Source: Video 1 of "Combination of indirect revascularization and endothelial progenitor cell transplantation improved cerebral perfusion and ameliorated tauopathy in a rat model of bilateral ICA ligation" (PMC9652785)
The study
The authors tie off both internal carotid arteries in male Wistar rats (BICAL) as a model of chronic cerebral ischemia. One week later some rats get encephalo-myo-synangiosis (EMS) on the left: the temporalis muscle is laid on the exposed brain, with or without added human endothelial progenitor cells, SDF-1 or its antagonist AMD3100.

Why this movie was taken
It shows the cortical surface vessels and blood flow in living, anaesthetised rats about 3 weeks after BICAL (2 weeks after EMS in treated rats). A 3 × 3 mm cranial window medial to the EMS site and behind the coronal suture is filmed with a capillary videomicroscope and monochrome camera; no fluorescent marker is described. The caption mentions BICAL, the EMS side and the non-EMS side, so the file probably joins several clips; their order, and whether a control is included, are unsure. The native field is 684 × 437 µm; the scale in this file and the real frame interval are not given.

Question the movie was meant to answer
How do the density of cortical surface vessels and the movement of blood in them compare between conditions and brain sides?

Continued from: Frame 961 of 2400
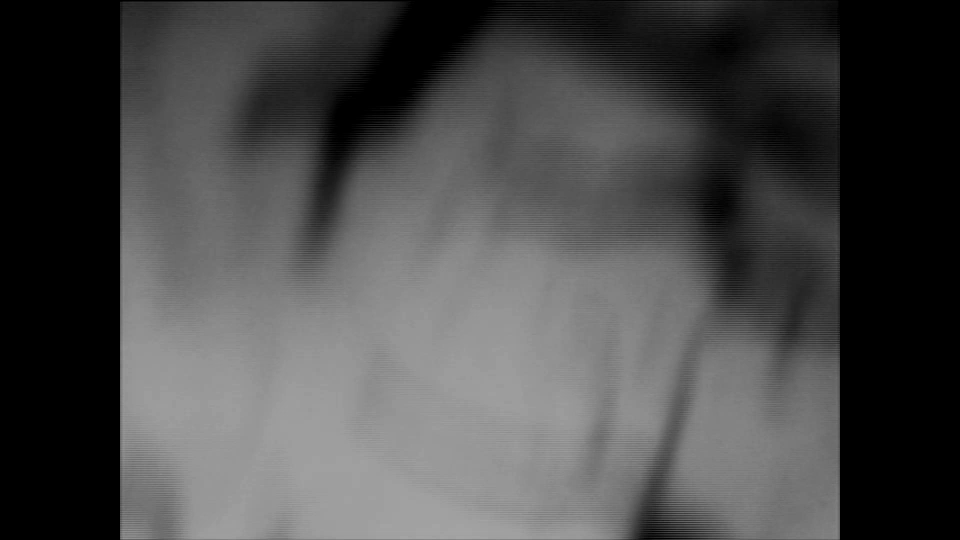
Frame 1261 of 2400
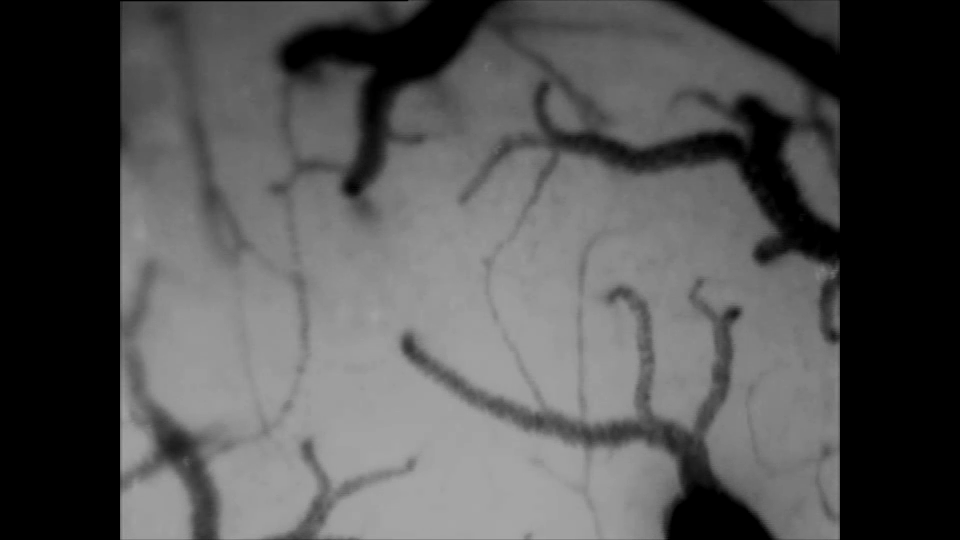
The cortex is now captioned "2 weeks after EMS-sham operation (non-sham operation side)", so this is the unoperated side of a control animal, presumably also carotid-ligated. Its pial vessels stay filled, and their layout holds while the brain shifts out and back every 72 to 76 frames, as breathing would do. The parallel vessels I described at the cut were largely smear.

Several blunt-tipped branches widen as they join, and three merge into a broad, round-ended trunk. Red cells run from these blunt tips toward the confluence, so they are venules surfacing and collecting into a vein. One slender beaded vessel links two venules, and its cells part at its bend: one stream runs up to the upper venule, the other down to the long one. Blood therefore probably rises at the bend and drains both ways. Another slender vessel seems to cross the long venule and continue.

In sharp focus, red cells look coarsely granular in the venules and beaded in the finest vessels, much as in the ligated-only clip. The upper venule moves slowest, less than half as fast as the blunt branches at the confluence, but none has stalled. The same venules look smooth whenever they blur, so the evenness I saw on the EMS side is weaker evidence of faster flow.

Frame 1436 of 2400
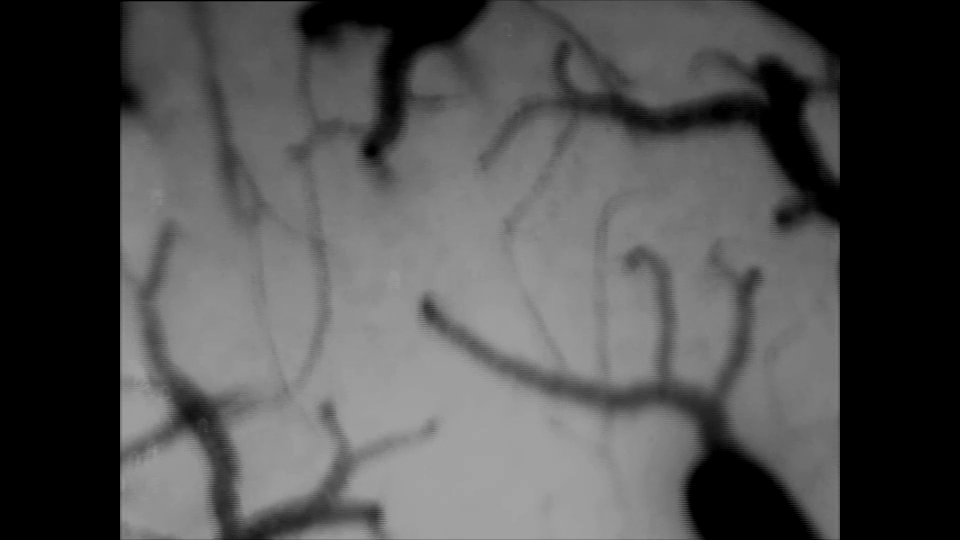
The control animal's unoperated cortex keeps its pial circulation filled through two more excursions about 70 frames apart, and the same branches, hooks and fine links return after each. When the tissue moves fastest, the long blunt-tipped venule looks wider and paler, but it regains its calibre once the surface settles. This is smear across its length, not dilation. The regular out-and-back movement with defocus again fits breathing.

The shifted field shows the trunk at the lower corner gathering several blunt-ended branches, as expected of a vein collecting venules that surface from the cortex. A paler vessel appears to cross it rather than join it, and a fine, beaded vessel carries its cells down toward that pale one, possibly a thin connection.

Red cells drain from the blunt tips as before. They move about two and a half times faster in the long venule than in the upper one, and in the same view the upper one looks coarser. Slow flow letting red cells aggregate would fit this, although local focus also differs, and the long venule was grainy earlier. My earlier claim that shared focus separates venules from arterioles was too firm, since venules alone can differ this much.

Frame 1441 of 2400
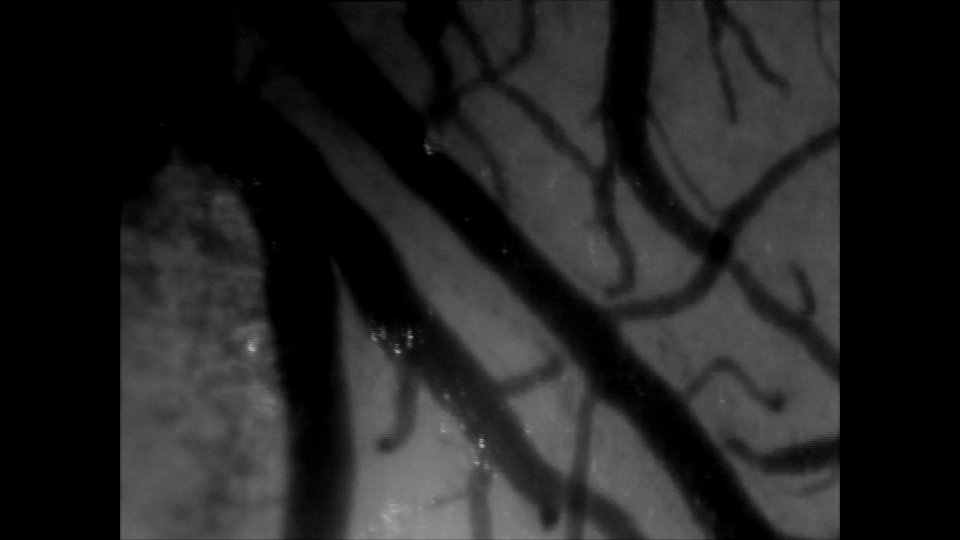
The movie has cut to another stretch of cortex. The whole vessel pattern is replaced within three frames, far too fast for remodelling, and no caption names the condition yet.

Here the pial circulation is dominated by very wide, blood-filled trunks. Two of them meet in a narrow fork and, with a third, run toward the same dark area, as surface veins do when they gather into a larger vein or sinus. Short hooked branches with blunt tips, probably venules surfacing from the cortex, join or approach these trunks.

Beyond the trunks, a curved side branch reaches the middle one and passes over or under a medium vessel. Their intersection is darkest, which fits two layers of blood overlapping, perhaps an arteriole crossing a venule, although a vessel diving there could look similar.

The mottled tissue beside the fork could be blood outside vessels, membrane or blurred small vessels. Dimmer lighting makes vessels look fuller, so this is not evidence of greater density or flow.

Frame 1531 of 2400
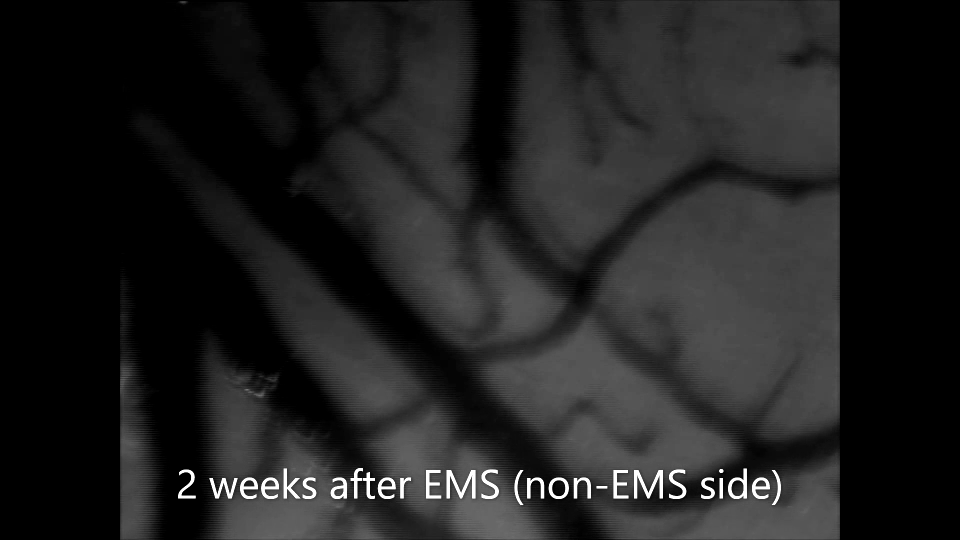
This cortex is now captioned "2 weeks after EMS (non-EMS side)", so it is the ungrafted hemisphere of a treated rat. It is the closest comparison for the EMS-side clip, though the two may not come from the same animal, and both sides lost their carotid supply.

The pial circulation stays filled and its calibres hold while the surface first lies almost still. Then the field slides sideways, slowly at first and then quickly, with a smaller shift along the axis that resembles the breath-like movement of the other clips. The sideways part is about twice as large, so the camera or head was probably moved to a neighbouring view.

The shift exposes where vessels lead. Beyond the crossing, the medium vessel continues to a wider one, meeting the blunt-tipped branch there. If the wider vessel is a vein, this could link two drainage territories. The curved branch stays dark and even across the crossing, which favours two overlapping vessels over a dive. These vessels came into view rather than grew, so neither density nor flow can yet be ranked against the EMS side.

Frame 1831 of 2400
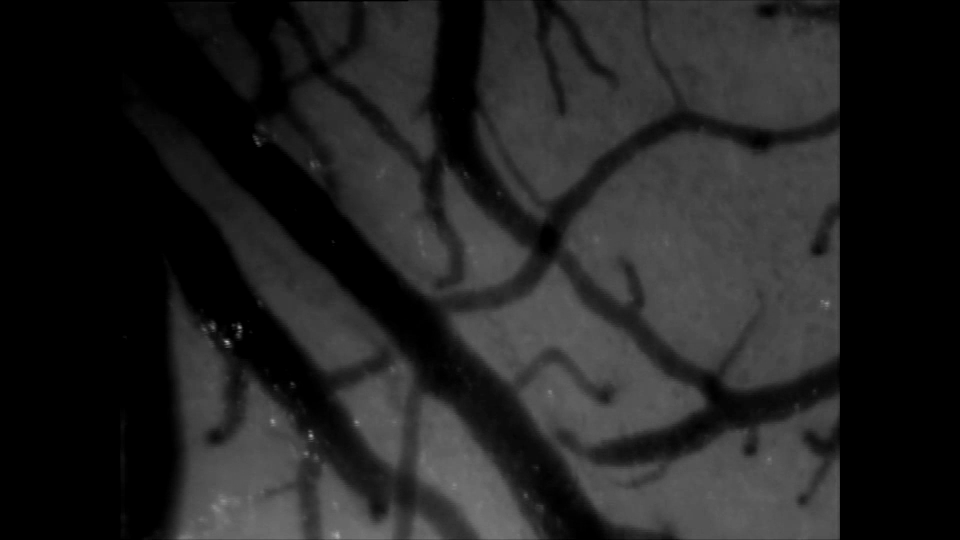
The ungrafted cortex keeps every comparable pial vessel filled, with no lasting calibre change, while its surface moves away and back three times, about 124 frames apart, and in and out of focus. This regular axial movement fits breathing. The sideways part of the last displacement does not reverse: the view stays on its new position, so that was a move of the camera or head.

The sharper views now show many short branches with blunt or hooked ends. In two that could be followed, red cells run away from the blunt end, so these are venules surfacing from the cortex. One short branch leaves the lower trunk and stops just short of the middle one, so these trunks are not visibly bridged there. In the broad vessel opposite, cells stream away from the tapered end and get wider company downstream, as in a collecting vein. The medium vessel, a narrowing continuation of a wide trunk, reaches it, so two drainage territories may be linked, but its own flow could not be followed.

The dark crossing persists in focus, consistent with overlap, although a junction remains possible. A hair-thin vessel reaching the bend of the curved branch was hidden by blur, not newly grown. The trunks are nearly opaque. This clip also refreshes its picture more slowly than the others, so speeds cannot be compared between them.

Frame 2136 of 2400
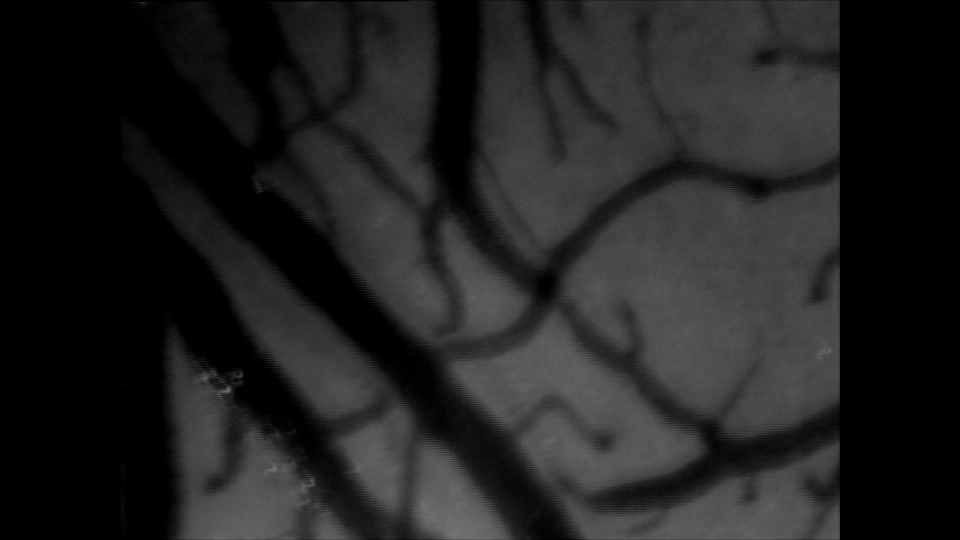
The ungrafted cortex keeps its pial circulation filled, and no vessel opens, closes or lastingly changes calibre, while its surface swings out and back twice along one axis, 124 frames apart. Early on, the curved branch and the collecting vein opposite looked wide and pale, but trunks and twigs lying closer to the direction of motion stayed dark. All regained their calibre once the tissue slowed, so this was smear, not dilation or loss of blood. The steady repeat interval fits breathing.

The calmer views show a slender vessel running beside the wide trunk to the curved branch, reaching it right next to the dark crossing. If it joins there, the crossing may include a true connection, so my preference for simple overlap is less secure. The blunt hook nearby still ends short of the curved branch, and red cells in its vessel run away from the hook, so it is a surfacing venule and not a diving arteriole. Cells in the collecting vein keep streaming from its tapered end. None could be followed in the curved branch, which may be an arteriole with faster flow.

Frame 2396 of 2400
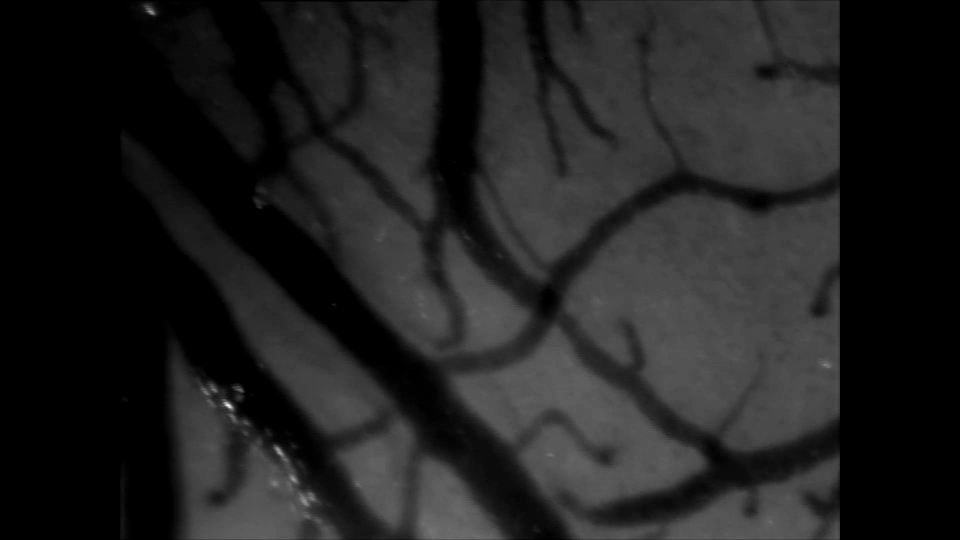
The ungrafted cortex keeps its pial circulation filled and its branches unchanged as the surface moves out and back twice more along the same axis and begins a third excursion, at the same interval as before. Halfway through, the curved branch fades while vessels lying along the motion stay dark; everything returns, so this is smear, not lost perfusion.

Some excursions bring more vessels into view. A branch leaving the underside of the middle trunk descends over or under the lower trunk. The overlap is a sharp dark patch and the branch continues on the far side, so it crosses rather than joins, and these probable veins are still not visibly bridged. The slender vessel now reaches the curved branch just beyond the dark crossing, so it says little about a connection there, and simple overlap remains plausible.

In the sharper current view, the collecting vein and some smaller branches look faintly mottled, so the evenness I described was partly blur. The mottling moves: red cells still stream from the collecting vein's tapered end and away from the hooked branch's blunt end. Direction can therefore be read in several venules, but without a real time scale these clips do not let me rank the sides by flow or attribute vessel differences to EMS.

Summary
The pial network carries arterial blood across the cortex, sends it down penetrating arterioles and collects it through surfacing venules into veins. Haemoglobin absorption shows which vessels hold blood. Four captioned clips follow, in frames because the real interval is unknown:
- ligation only, 3 weeks after BICAL (1 to about 477)
- EMS side, 2 weeks after EMS (481–957)
- unoperated side of an EMS-sham animal (961–1437)
- non-EMS side (1441–2397)

Within each clip, comparable vessels stayed filled and kept their calibre, and none visibly grew or closed. Network changes at 481, 961 and 1441 were cuts. Red cells could be followed in all four clips, and in most followed venules they ran from blunt tips toward larger veins. The cortex moved out and back regularly, about every 80, 57, 72 and 124 frames in the four clips. This is probably breathing rocking the head, because the probable bone or dural edge moved with the vessels on the EMS side. One sideways slide early in the non-EMS clip (about 1485–1545) never reversed and was probably a camera or head move. Fading during motion was smear or defocus, not lost perfusion.

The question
This movie answers it partly. For layout, the EMS side shows linked, winding small vessels between wide trunks (546, 801). Ligation-only cortex looks sparser at frame 1, but blur hid thin vessels there. The sham animal's unoperated side has fine links (1436), and the non-EMS side has crossings and wide trunks (2396). EMS-side cortex therefore cannot be called denser: there is one field per condition, and vascular territory, focus, lighting and possibly scale are unmatched. No normal cortex is captioned.

For blood movement, direction and relative speed within a clip are readable in slow venules and beaded fine vessels. No followed vessel was stalled. Scaled to each clip's own breath-like cycle, the cells covered very roughly 5–25% of the field width per cycle, with the clips overlapping. That does not rank the sides: breathing rates may differ, scale is uncertain, and the non-EMS clip refreshes its picture more slowly. Smooth vessels and opaque trunks could not be followed, so arterial supply, which EMS is meant to help, remains untested here.

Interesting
1. Coarse red-cell texture may mark slow drainage. In the sham animal, cells in the coarser upper venule moved about two and a half times slower than in the smoother long venule in the same view (1261–1436). Confidence is low to moderate, because focus also changes the texture, and a ragged, granular branch appears on the EMS side too (801). High-speed imaging of labelled red cells, before and after ligation, would measure speed and aggregation.

2. On the EMS side, red cells reach a junction from a thin U-shaped vessel and from a short branch beneath the wide trunk, moving away from the trunk (746, 956). Blood probably leaves toward the winding vessel or the dark tip, so this branch does not drain the network into that trunk. Whether the loop is collateral supply or venous is uncertain. Two-photon imaging of plasma dye with smooth-muscle labelling would show direction and vessel type; repeated imaging from before EMS would test remodelling.

3. Most blunt-tipped branches that could be followed carry blood outward from the tip, in every clip, so much of the visible small-vessel network is venous. I am fairly confident for the branches followed. Total vessel density could then misrepresent arterial supply; counting arteries and veins separately by transit time of an injected dye would test this. In the sham animal one beaded vessel even drains both ways from its bend into two venules (1261).

